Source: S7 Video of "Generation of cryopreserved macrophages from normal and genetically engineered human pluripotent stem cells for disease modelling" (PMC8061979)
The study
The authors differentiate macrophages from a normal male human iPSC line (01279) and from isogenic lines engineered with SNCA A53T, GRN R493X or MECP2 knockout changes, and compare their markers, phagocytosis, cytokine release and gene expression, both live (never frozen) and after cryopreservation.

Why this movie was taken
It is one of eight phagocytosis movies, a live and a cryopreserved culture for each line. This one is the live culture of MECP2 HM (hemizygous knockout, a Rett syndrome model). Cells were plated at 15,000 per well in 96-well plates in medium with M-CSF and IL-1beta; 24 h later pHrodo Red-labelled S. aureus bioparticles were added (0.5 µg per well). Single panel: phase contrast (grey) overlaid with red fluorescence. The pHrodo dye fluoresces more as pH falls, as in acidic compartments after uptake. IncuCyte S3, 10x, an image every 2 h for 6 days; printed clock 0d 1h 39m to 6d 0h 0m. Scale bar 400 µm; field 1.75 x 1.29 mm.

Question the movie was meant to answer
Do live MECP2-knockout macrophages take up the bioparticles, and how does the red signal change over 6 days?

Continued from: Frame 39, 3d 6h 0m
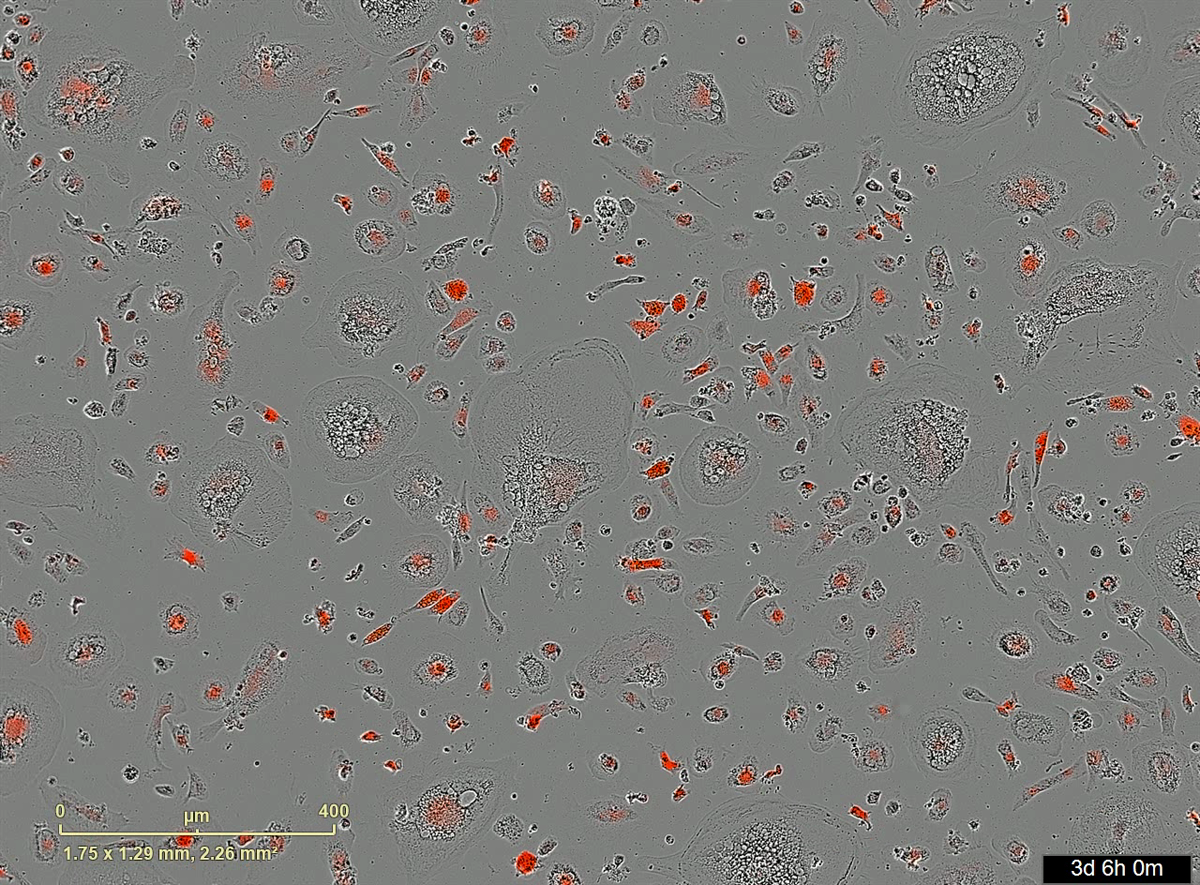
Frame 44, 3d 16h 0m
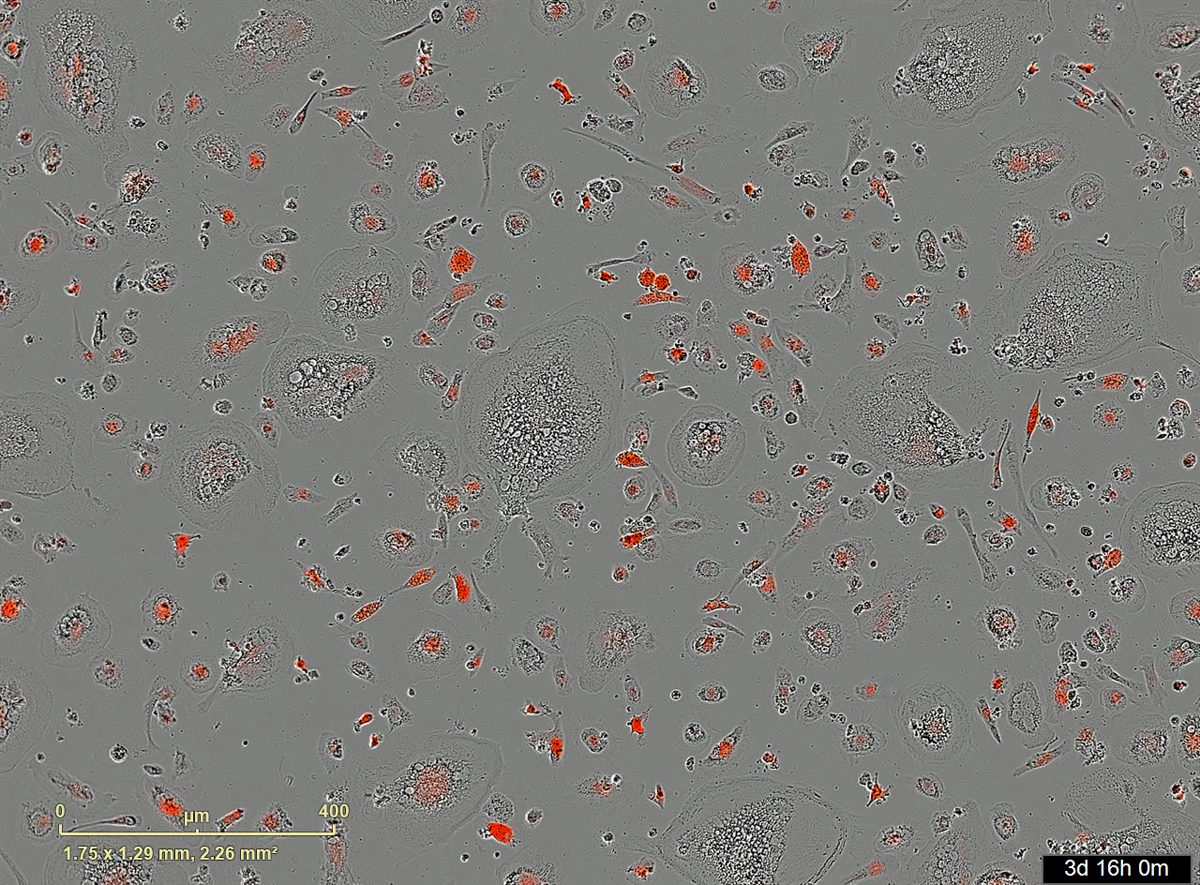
The MECP2-null giants reverse much of their earlier vesicle packing, while many smaller cells stay loaded even as pHrodo across the culture slips by about a tenth. In the broad flat cell, vesicles spread steadily from the tail over about eight hours and refill most of the once-clear front, inside a nearly unchanged margin. Outward microtubule transport, probably kinesin-driven, or relaxed inward pulling could do this. Its pHrodo patch moves to the centre, then fades almost completely by 3d 14h. Spreading dilutes clustered cargo, but higher pH, dye degradation or focus are also possible; an earlier fading reversed, so permanent loss is not established.

The arch-shaped giant at the right likewise refills into a broad oval. Below it, the fan-shaped giant does the opposite, gathering its vesicles into a wedge at one edge by 3d 12h, with pHrodo within the wedge. These opposite shifts argue against a shared culture-wide trigger. Right of the scale bar, the loaded cell no longer shows its oval vacuole, so it was transient; collapse, fusion or expulsion remain possible.

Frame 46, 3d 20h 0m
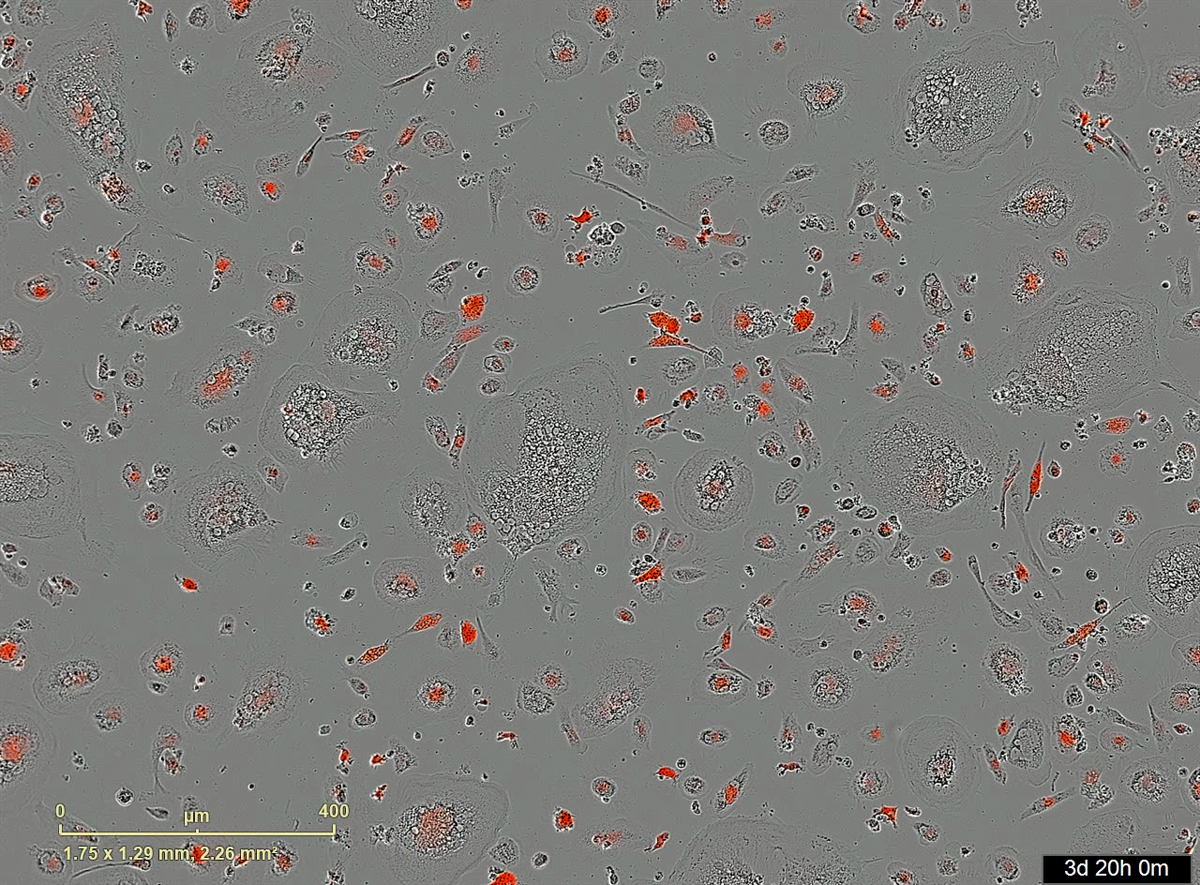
The giants keep repacking their vesicles, each on its own schedule, while most smaller loaded MECP2-null cells keep their pHrodo. In the broad flat cell, the refilled front proves brief: vesicles withdraw from it within two hours, then clear the left flank too, leaving a curved mass with a column still reaching upward. The outer margin stays spread, so changing transport or cytoskeletal anchoring is likelier than whole-cell contraction. Its pHrodo remains very faint even as vesicles pack together again, which weakens simple dilution as the cause of the earlier fading. Cargo degradation, raised pH or cargo lying out of focus remain possible.

The fan-shaped giant opens its edge-bound wedge within two hours and stays filled, its pHrodo now more diffuse.

Above and to the right of the broad cell, a loaded spindle extends a long process that reaches a pale neighbour and persists. The signal stays in the spindle's body, so this shows contact without evident cargo transfer. Beside it, two bright round cells change shape and press together, but fusion cannot be established.

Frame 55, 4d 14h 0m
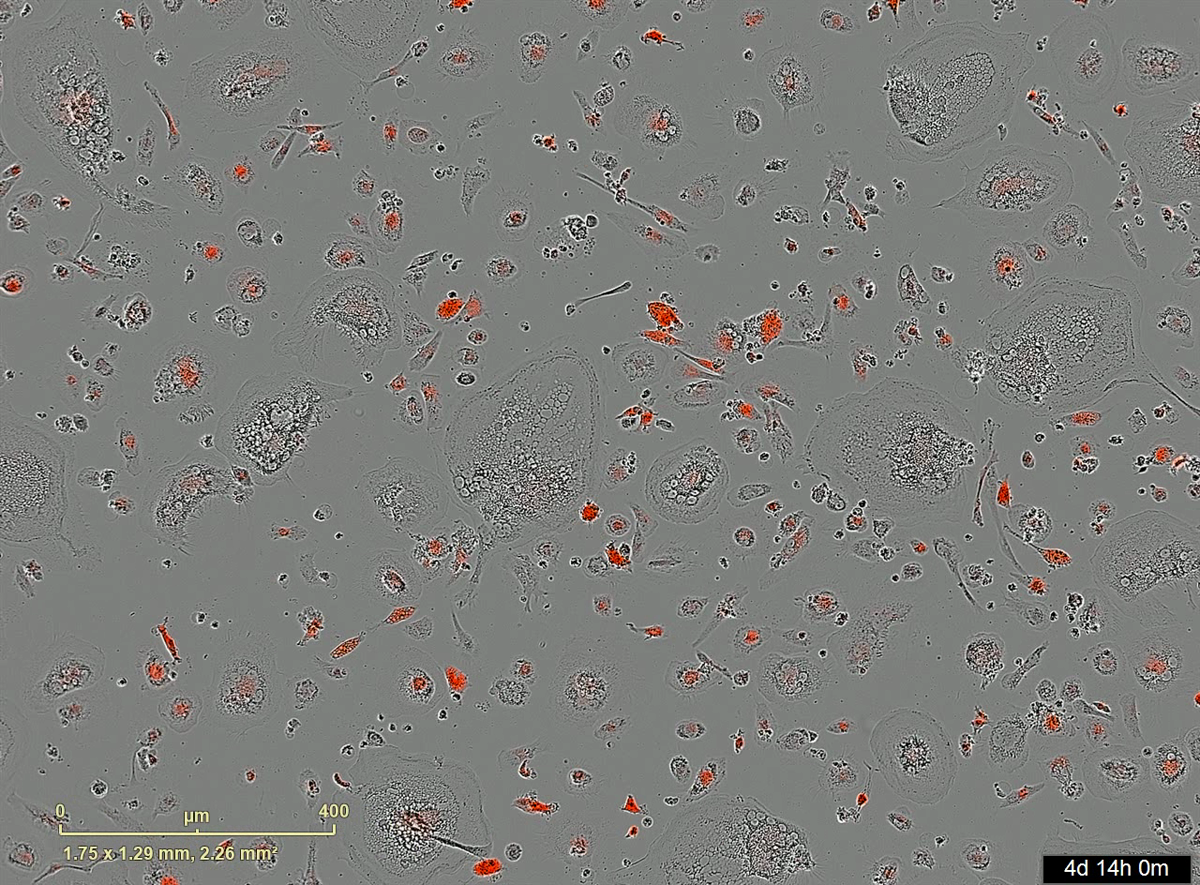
The largest MECP2-null cell brings its vesicles back across its front and sorts them as it does so. The broad flat cell's mass first narrows, then spreads diagonally upward by 4d 2h. From 4d 6h, small, dense vesicles collect toward the tail while larger, clear ones occupy the front, a pattern that largely persists. Different motor attachment or crowding could separate these compartments. Weak pHrodo reappears among the dense vesicles, so my suggestion that its earlier fading might be cargo degradation now looks less likely; altered acidity or focus fits better.

Other giants differ. The vesicle-packed giant develops larger clear vacuoles, perhaps by vesicle fusion or swelling, without a matching pHrodo rise. The fan-shaped giant and the one right of the scale bar end with weaker central signal, but neither fading can be called permanent.

Across the culture the loaded area falls by almost a quarter, and there are fewer bright cells than before, so loss is outpacing uptake. Many of the rest are small cells that stay bright. One rounds up against the broad cell's margin and keeps its load, so contact brings no evident engulfment or cargo transfer.

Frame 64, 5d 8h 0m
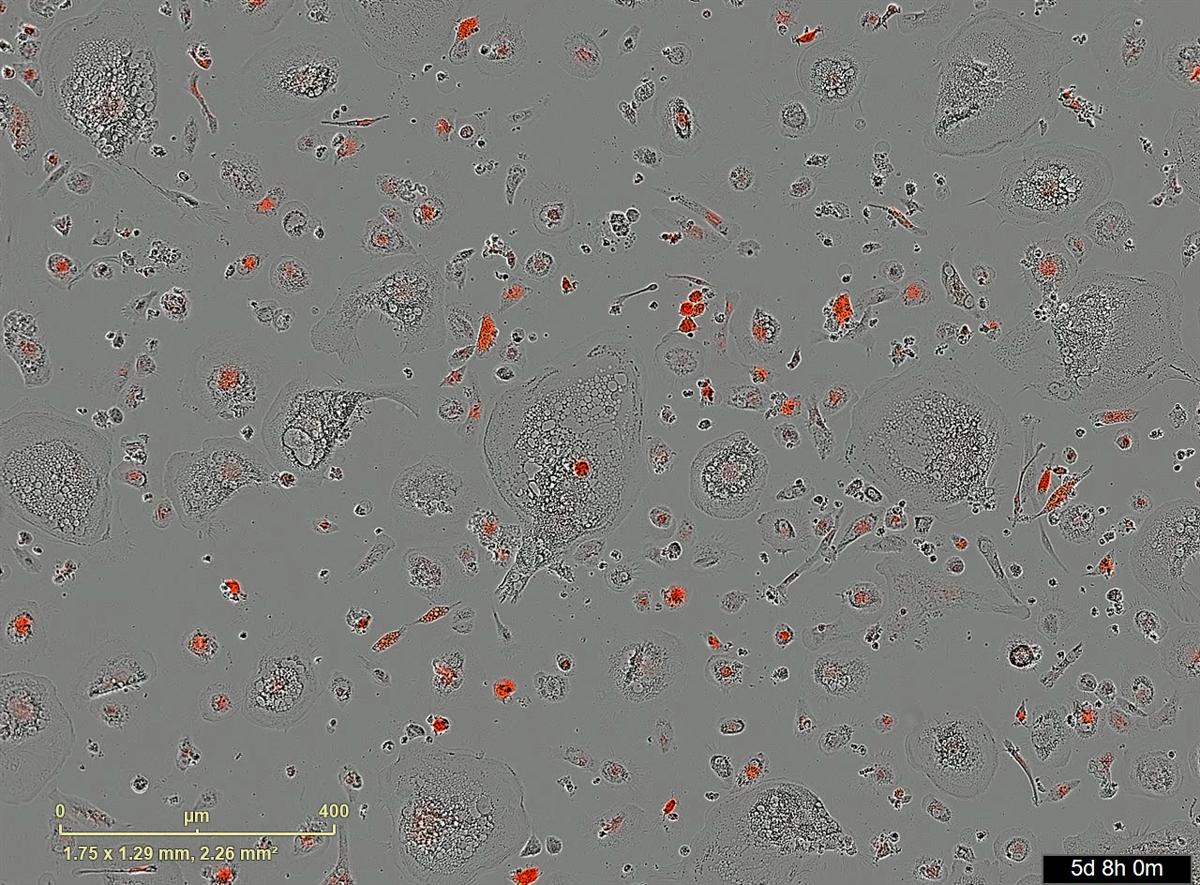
The broad flat cell now appears to take in, or be overrun by, its loaded neighbour. The round, pHrodo-bright cell, about 23 µm across, was smooth and compact by 4d 20h and stayed at the margin until 5d 4h. Within the next two hours it moved about 50 µm to lie well inside the vesicle field, and went deeper by 5d 8h. Efferocytosis of a dying macrophage is plausible, since multinucleated giant cells ingest targets 20 to 45 µm wide (PMC4675895), but a cell crawling over or under it would look similar. My earlier reading of contact without engulfment now needs reopening. The body's size and brightness hardly change, so no cargo dispersal is evident.

The giant also repacked: dense vesicles first crowded into a tail-end band, then spread forward by 5d 6h as the body crossed inward, so the earlier sorting was reversible.

The vesicle-packed giant extended a long process while very large vacuoles came and went: two by 4d 20h, none at 5d 2h, then a single larger one by 5d 6h. They show little pHrodo, favouring fusion and fluid swelling over particle uptake. Many smaller cells stay loaded, but fewer than before.

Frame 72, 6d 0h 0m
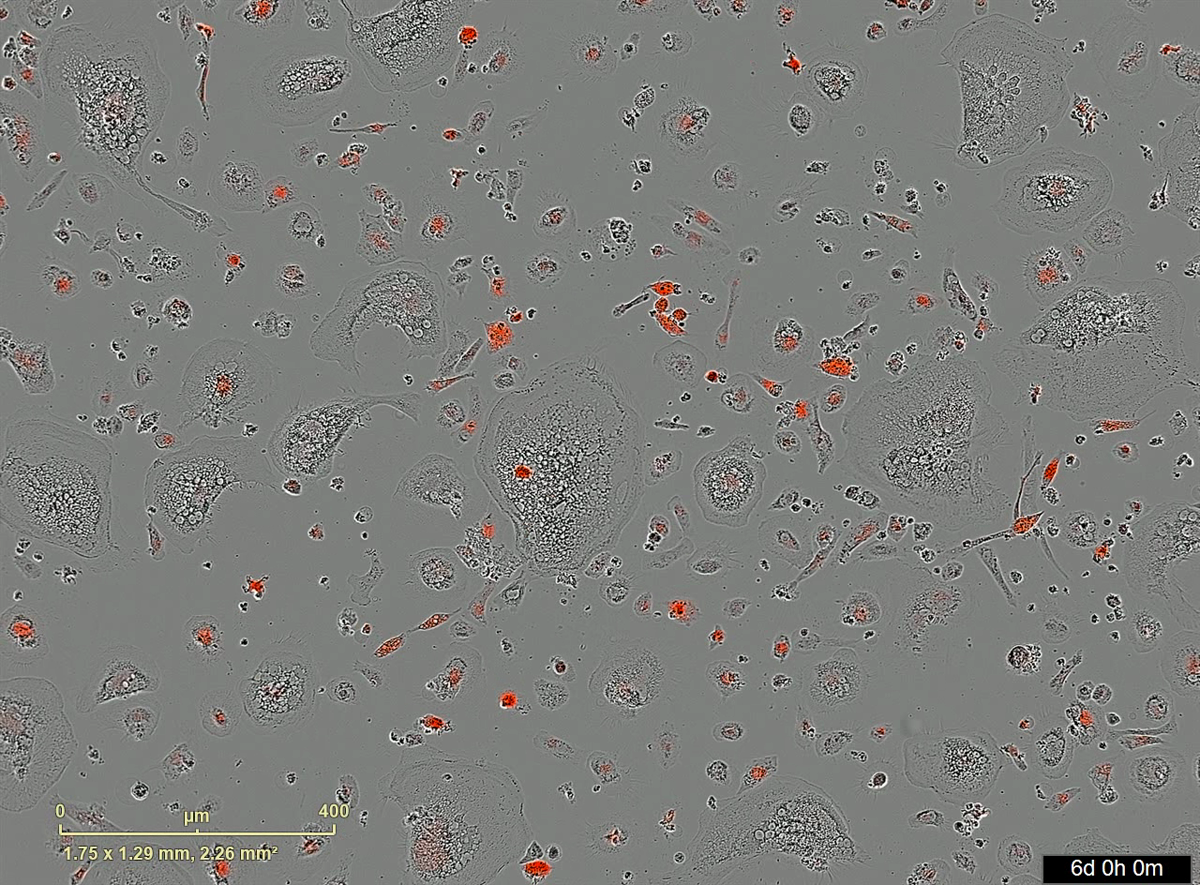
The broad flat cell carries the compact, loaded body roughly 80 µm across its vesicle field, keeping it inside its margin throughout. The body has now stayed there for about 18 hours, which favours engulfment over a brief crossing, although a rider above or below the cell remains possible. It stays compact and bright, so digestion is not evident, and because it was bright beforehand, pHrodo cannot report a newly acidified phagosome. Meanwhile the giant retracts its tail to leave a rounded base, and its large front vesicles give way to a more uniform central mass, probably through rear contraction and vesicle remodelling.

The vesicle-packed giant keeps its very large vacuole, though smaller, to 5d 20h, then loses it by 5d 22h without a pHrodo burst, consistent with shrinkage, fragmentation or expulsion of fluid.

The culture's loaded area levels off at about 1% of the field. Live MECP2-null macrophages therefore take up particles, and scattered small cells keep acidified signal through six days. The live control line rises more than sixfold within 18 h and stays high, but its field is much denser, so this cannot be assigned to MECP2 loss.

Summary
MECP2-null macrophages bind bacterial particles, enclose them in phagosomes and acidify these by V-ATPase and lysosome fusion, known steps that pHrodo reports together. Uptake was under way by 1h 39m. Signal then rose sharply from 2 h to 4 h, from about 1.9% to 2.9% of the field, and peaked near 3.2% at 16 to 22 h. It slipped at about one day, held to 1d 16h, then fell steadily to 1.9% at 3d 6h and 1.0% at 6d. Bright objects became fewer, and cells that could be followed also dimmed. Dark specks between cells thinned about fourfold from their 12 h level, mostly by the third day, so fresh particles ran short. Loaded cells kept crawling, rounding and stretching. Large, flat, vesicle-filled cells became prominent, most weakly labelled; the central giant lost most of its signal by 1d 4h. Fusion, growth and spreading could each contribute. Vesicles repeatedly gathered and dispersed, probably through microtubule motors and actin; the central giant cleared its front by 3d 6h and refilled it by 3d 16h. Between 5d 4h and 5d 6h a bright body entered that giant's outline and was still there at 6d.

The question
Largely answered for this culture. Uptake is clear: granular pHrodo sits in moving cells while free specks stay dark. Signal rises about 1.8-fold by 16 h, then falls by about two thirds from its peak. Digestion, higher pH, expulsion or loss of loaded cells could explain the fall. Bleaching alone is unlikely, because the live control line kept its signal on the same schedule, although continuing uptake could hide some bleaching. That control rises from 2% to 13% of its field by 18 h and is near 15% at 6d. Its field is far denser, but signal per cell-covered area is also higher at 22 h (about 21% against 8%). MECP2 loss is not shown to be the cause: live SNCA A53T and GRN R493X cultures also reach about 8%, and cryopreserved MECP2-null cells about 9%. Live MECP2-null cells show the deepest late fall of these five cultures, but this is one field each, with display scaling unknown. Without an acidification blocker, particle load and pH cannot be separated, and the onset of uptake is missed.

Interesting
1. Vesicle-packed giants become prominent while smaller cells carry most of the bright signal. Similar giants appear in the GRN R493X culture, so they are not peculiar to MECP2 loss. Giants may have taken up less, diluted their cargo or degraded it faster. The pattern is fairly certain, its cause is not. Test: nuclear and membrane labels to detect fusion, neutral-lipid and lysosome dyes, a pH-insensitive particle label and particle-free wells.

2. A bright body about 23 µm across enters the central giant by 5d 6h and stays equally bright to 6d. This could be engulfment of a whole macrophage with slow digestion; giant cells elsewhere ingest targets of 20 to 45 µm (PMC4675895). Moderately likely; a cell riding above or below is possible. Test: mix cells with two membrane labels, add a death marker and image confocally.

3. Giants reversibly clear and refill broad cytoplasmic regions inside nearly fixed margins, on separate schedules. This suggests local control of organelle transport. The movement is certain, its motor basis a guess. Test: image lysosomes and microtubules, then inhibit dynein, kinesin or actin, comparing MECP2-null with density-matched control cells.

